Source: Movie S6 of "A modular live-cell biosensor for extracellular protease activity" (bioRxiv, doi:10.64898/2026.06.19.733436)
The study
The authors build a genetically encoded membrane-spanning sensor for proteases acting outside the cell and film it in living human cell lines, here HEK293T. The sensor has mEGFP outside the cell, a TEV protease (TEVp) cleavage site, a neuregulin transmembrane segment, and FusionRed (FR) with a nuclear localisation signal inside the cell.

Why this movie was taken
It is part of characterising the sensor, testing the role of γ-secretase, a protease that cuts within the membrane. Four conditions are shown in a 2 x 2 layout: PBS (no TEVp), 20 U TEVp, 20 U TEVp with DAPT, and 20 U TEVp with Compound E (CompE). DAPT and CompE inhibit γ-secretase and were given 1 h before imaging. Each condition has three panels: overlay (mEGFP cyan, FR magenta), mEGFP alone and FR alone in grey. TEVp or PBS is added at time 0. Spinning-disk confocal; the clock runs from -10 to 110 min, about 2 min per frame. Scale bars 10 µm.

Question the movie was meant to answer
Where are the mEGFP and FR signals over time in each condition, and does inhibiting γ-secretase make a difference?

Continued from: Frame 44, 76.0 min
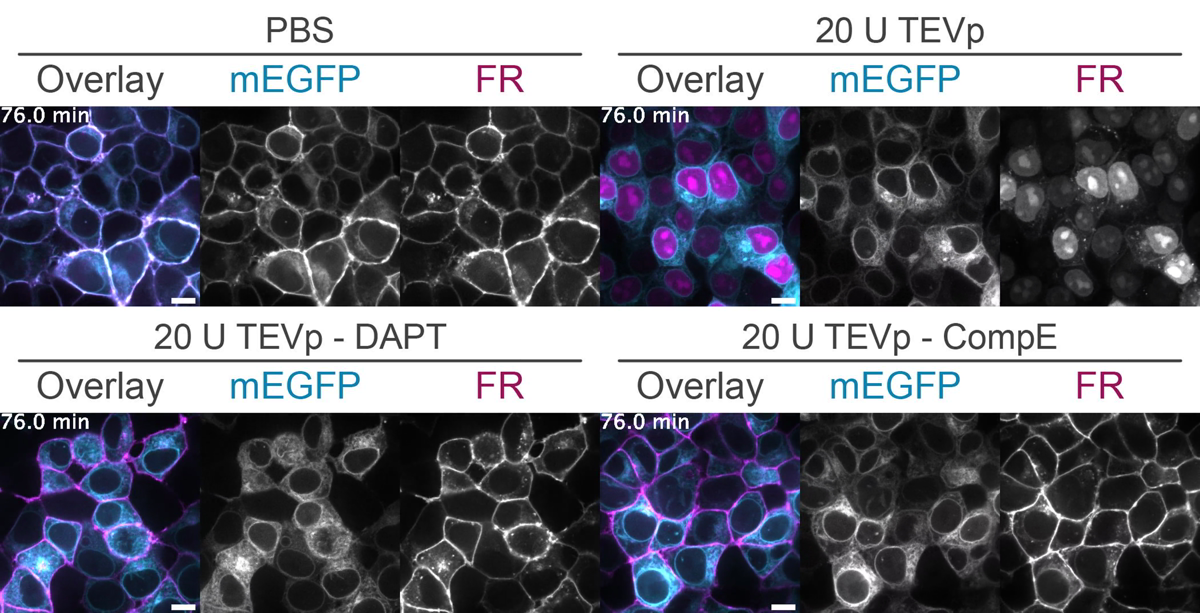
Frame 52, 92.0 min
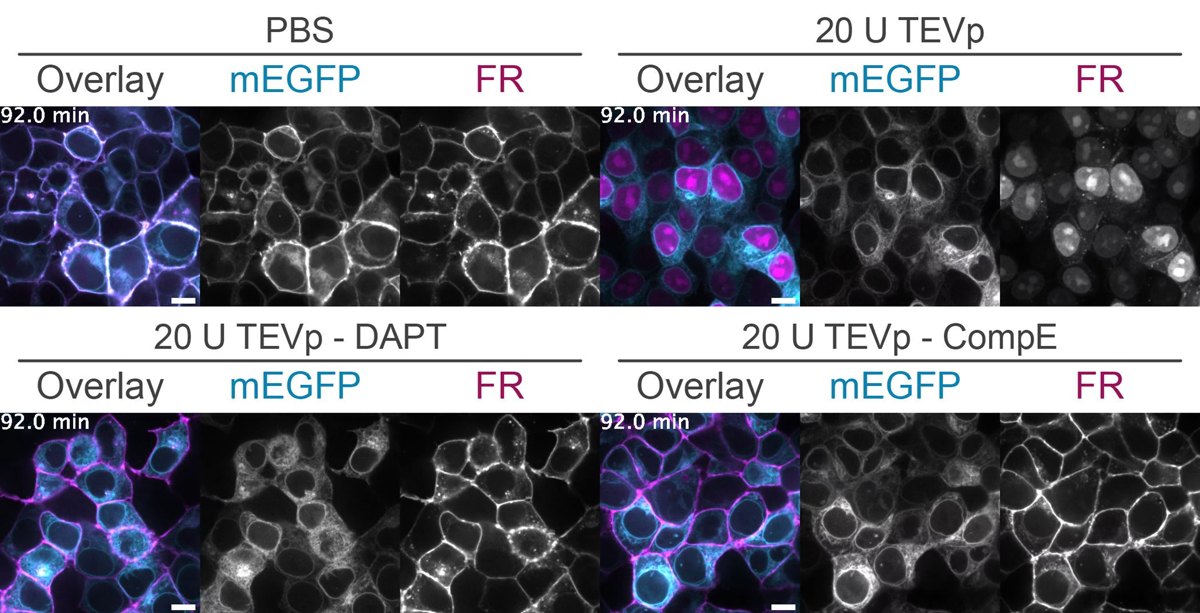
The sensor's overall pattern persists, but its nuclear signal begins to slip. In the TEVp-only cells, nuclei move and change shape and lose roughly 5–8% of their FR over these 16 minutes, while the borders stay nearly empty. Release by γ-secretase now probably lags slightly behind FR loss; the protected mEGFP pool dims a little too, so less new sensor may be arriving, although a small focal drift could contribute. With DAPT or CompE, uncut stub still holds FR at the membrane and interphase nuclei stay dark 92 minutes after TEVp, so the block has not leaked visibly.

The DAPT cluster remains active. One cell at its edge pulls away from its neighbours and narrows, carrying membrane FR along its outline and processes. Both presumed mitotic cells stay rounded with reticular mEGFP around darker centres, and neither divides. A further nucleus develops a small mEGFP-marked indentation by 90–92 min, perhaps an early envelope fold before mitosis, though interphase nuclei also fold.

In PBS, the shrunken cell keeps throwing out and retracting round blebs. The strongly expressing cell rounds up somewhat and forms a new beaded, ruffled edge in which mEGFP and FR brighten together, again pointing to folded membrane with intact sensor.

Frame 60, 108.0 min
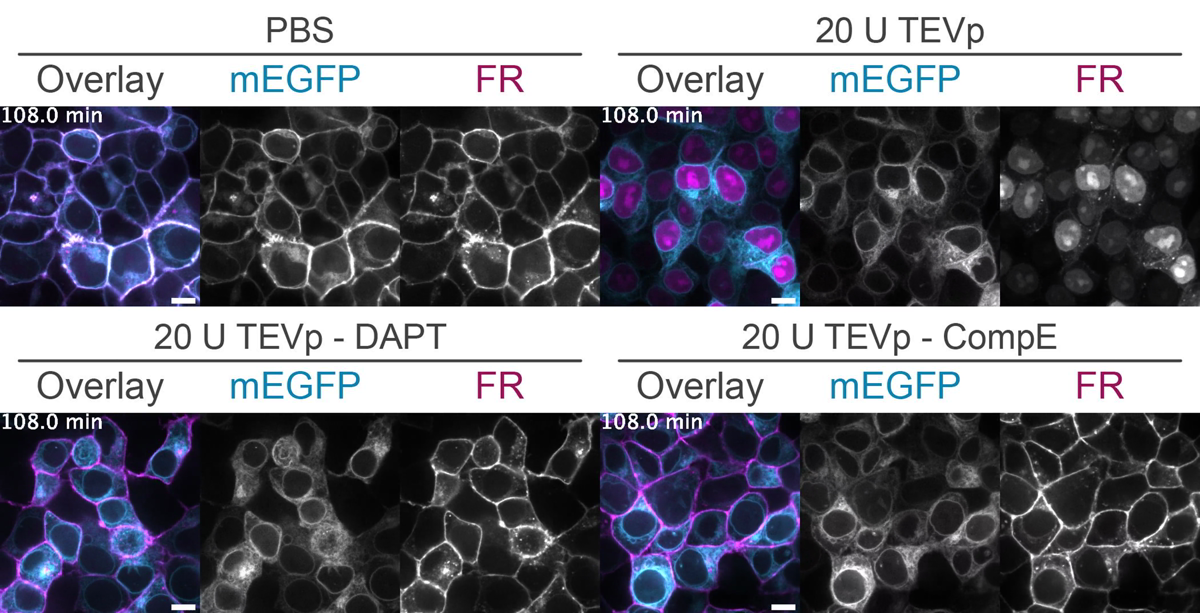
The sensor's end state holds in pattern to 108 min, while nuclear FR in the TEVp-only cells drifts down to somewhat over 10% below its 44–52 min peak. Their borders stay nearly empty, so loss now modestly exceeds release. With DAPT or CompE, FR stays at the membrane at about its level before TEVp, and interphase nuclei remain dark. Some DAPT borders look thinner and more beaded, with puncta nearby. Slow endocytosis of the uncut stub could explain this, as could focus, but there is no large net loss and, without nuclear gain, no leak in the γ-secretase block.

In the DAPT cluster, the upper presumed mitotic cell reorganises its ER: the diffuse mEGFP mesh sharpens into a ring with curved strands inside by 106–108 min. This could be ER sheets gathering around chromosomes or an envelope starting to re-form, but no division is visible. The indented nucleus flattens its notch around 98 min, shows a small curved fold at 102–104 min and has a smooth rim by 106–108 min. Its fold was probably an interphase one, not the start of mitosis.

The strongly expressing PBS cell extends its ruffles into fingers from about 100 min, and the shrunken neighbour goes on blebbing. mEGFP and FR coincide in both, so their sensor remains intact.

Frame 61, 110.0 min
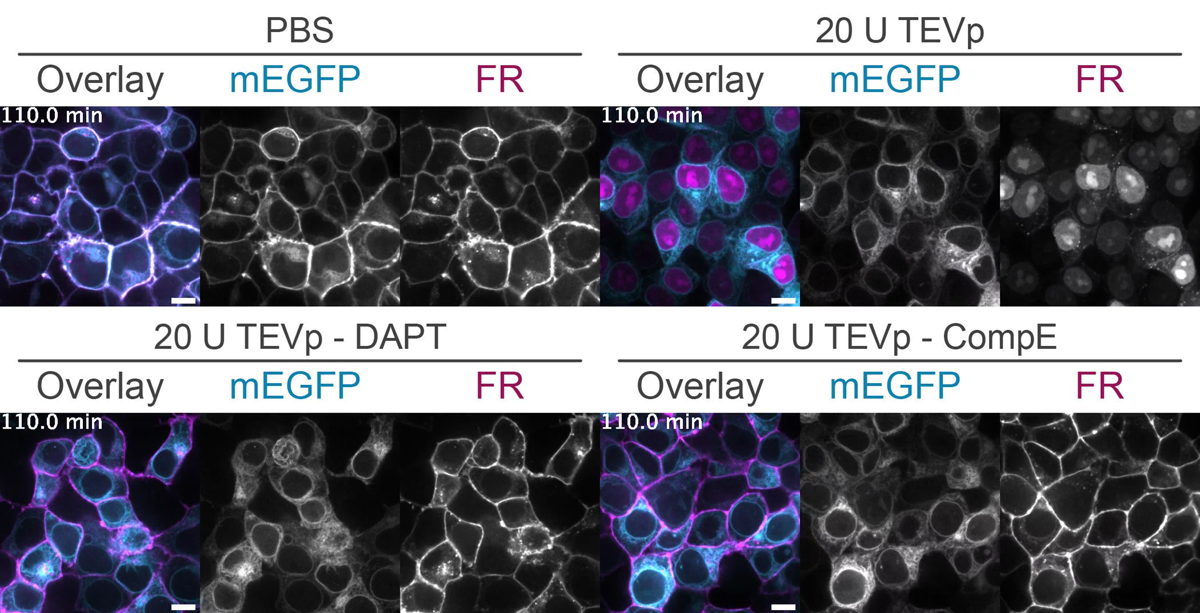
The movie closes with the sensor still in its end state. Over these two minutes, TEVp-only nuclei keep their FR and their borders stay nearly empty, while DAPT and CompE cells hold FR at the membrane with dark interphase nuclei. TEVp therefore strips surface mEGFP with or without inhibitor, but freeing FR needs γ-secretase activity. Two inhibitors agree on this, though neither completely excludes off-target effects.

In the DAPT cluster, the upper presumed mitotic cell's ER condenses further into thicker, looping mEGFP strands, continuing the reorganisation seen at 106–108 min. These may be ER sheets wrapping chromosomes or early envelope re-formation; without a DNA marker or visible division, neither is established. The lower presumed mitotic cell shows a hazier centre and a more irregular FR border, perhaps from a shape change or from shifting in the optical slice.

The PBS cell's fingers collapse into a more tangled, beaded edge, where mEGFP and FR still coincide, so its sensor remains intact.

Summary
The sensor relays an extracellular cut to the nucleus in two steps: TEVp releases mEGFP outside the cell, then γ-secretase frees FR from the membrane stub for nuclear import. Before addition, all four populations carry intact sensor, with mEGFP and FR sharing cell borders and nuclei dark in FR. At 0 min, TEVp-treated cells crumple briefly, probably an osmotic or mixing shock. In TEVp-only cells, FR haze appears in cytoplasm and nuclei at 2 min, nuclei match or pass their cytoplasm at about 6 min, and nuclear FR is near its maximum by 28 min, when membrane FR has nearly gone. It peaks around 44–52 min and then declines by somewhat over 10% to 110 min. The surface pool is probably spent, with residual release nearly covering a slow loss; in the companion washout movie, nuclear FR fades only over hours. With DAPT or CompE, borders lose mEGFP but keep FR, and interphase nuclei stay dark throughout. In every TEVp-treated population, mEGFP persists in a network and nuclear rim, most likely ER sensor out of TEVp's reach. PBS cells move and reshape, and one shrinks and blebs, but they keep both signals at their borders.

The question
The movie answers it clearly: γ-secretase inhibition makes a large difference, but only to FR. At -10 min, mEGFP and FR share borders in all conditions, and with PBS they still do at 110 min. TEVp alone removes border mEGFP and moves FR from membrane to nucleus (2, 6 and 28 min, still there at 76 and, slightly dimmer, at 110 min). With DAPT or CompE, border mEGFP is still lost, but FR stays at the membrane at about its starting level (28, 76 and 110 min). The first cut therefore does not need γ-secretase, while FR release does. The movie does not give exact rates or the cut site within the membrane, exclude shared off-target effects, or show replicates.

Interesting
1. TEVp-treated cells crumple at 0 min and largely recover within minutes, while PBS cells do not. Companion-movie cells whose sensor lacks the cut site also ruffle with TEVp, so sensor cleavage is not the trigger. Glycerol in the enzyme stock may draw water out; PBS would then not be a matched control. The shape change is clear, the cause uncertain. Test enzyme buffer alone and inactive TEVp, tracking cell volume.

2. The uncut stub remains at the membrane for nearly two hours with inhibitor, with little net loss of border FR and only some internal puncta. Endocytosis may be slow, or balanced by recycling and new delivery. Persistence is clear, the mechanism unknown. Block synthesis, label surface stub in a pulse-chase, and wash out inhibitor to see whether the stored stub still releases FR.

3. Freed FR concentrates in bright spots inside nuclei, probably nucleoli, where the basic localisation signal may bind RNA. Enrichment is clear; nucleolar identity is likely but unmarked. Co-image a nucleolar marker, change the localisation signal, and use photobleaching recovery to ask whether binding there retains FR and prolongs the readout.

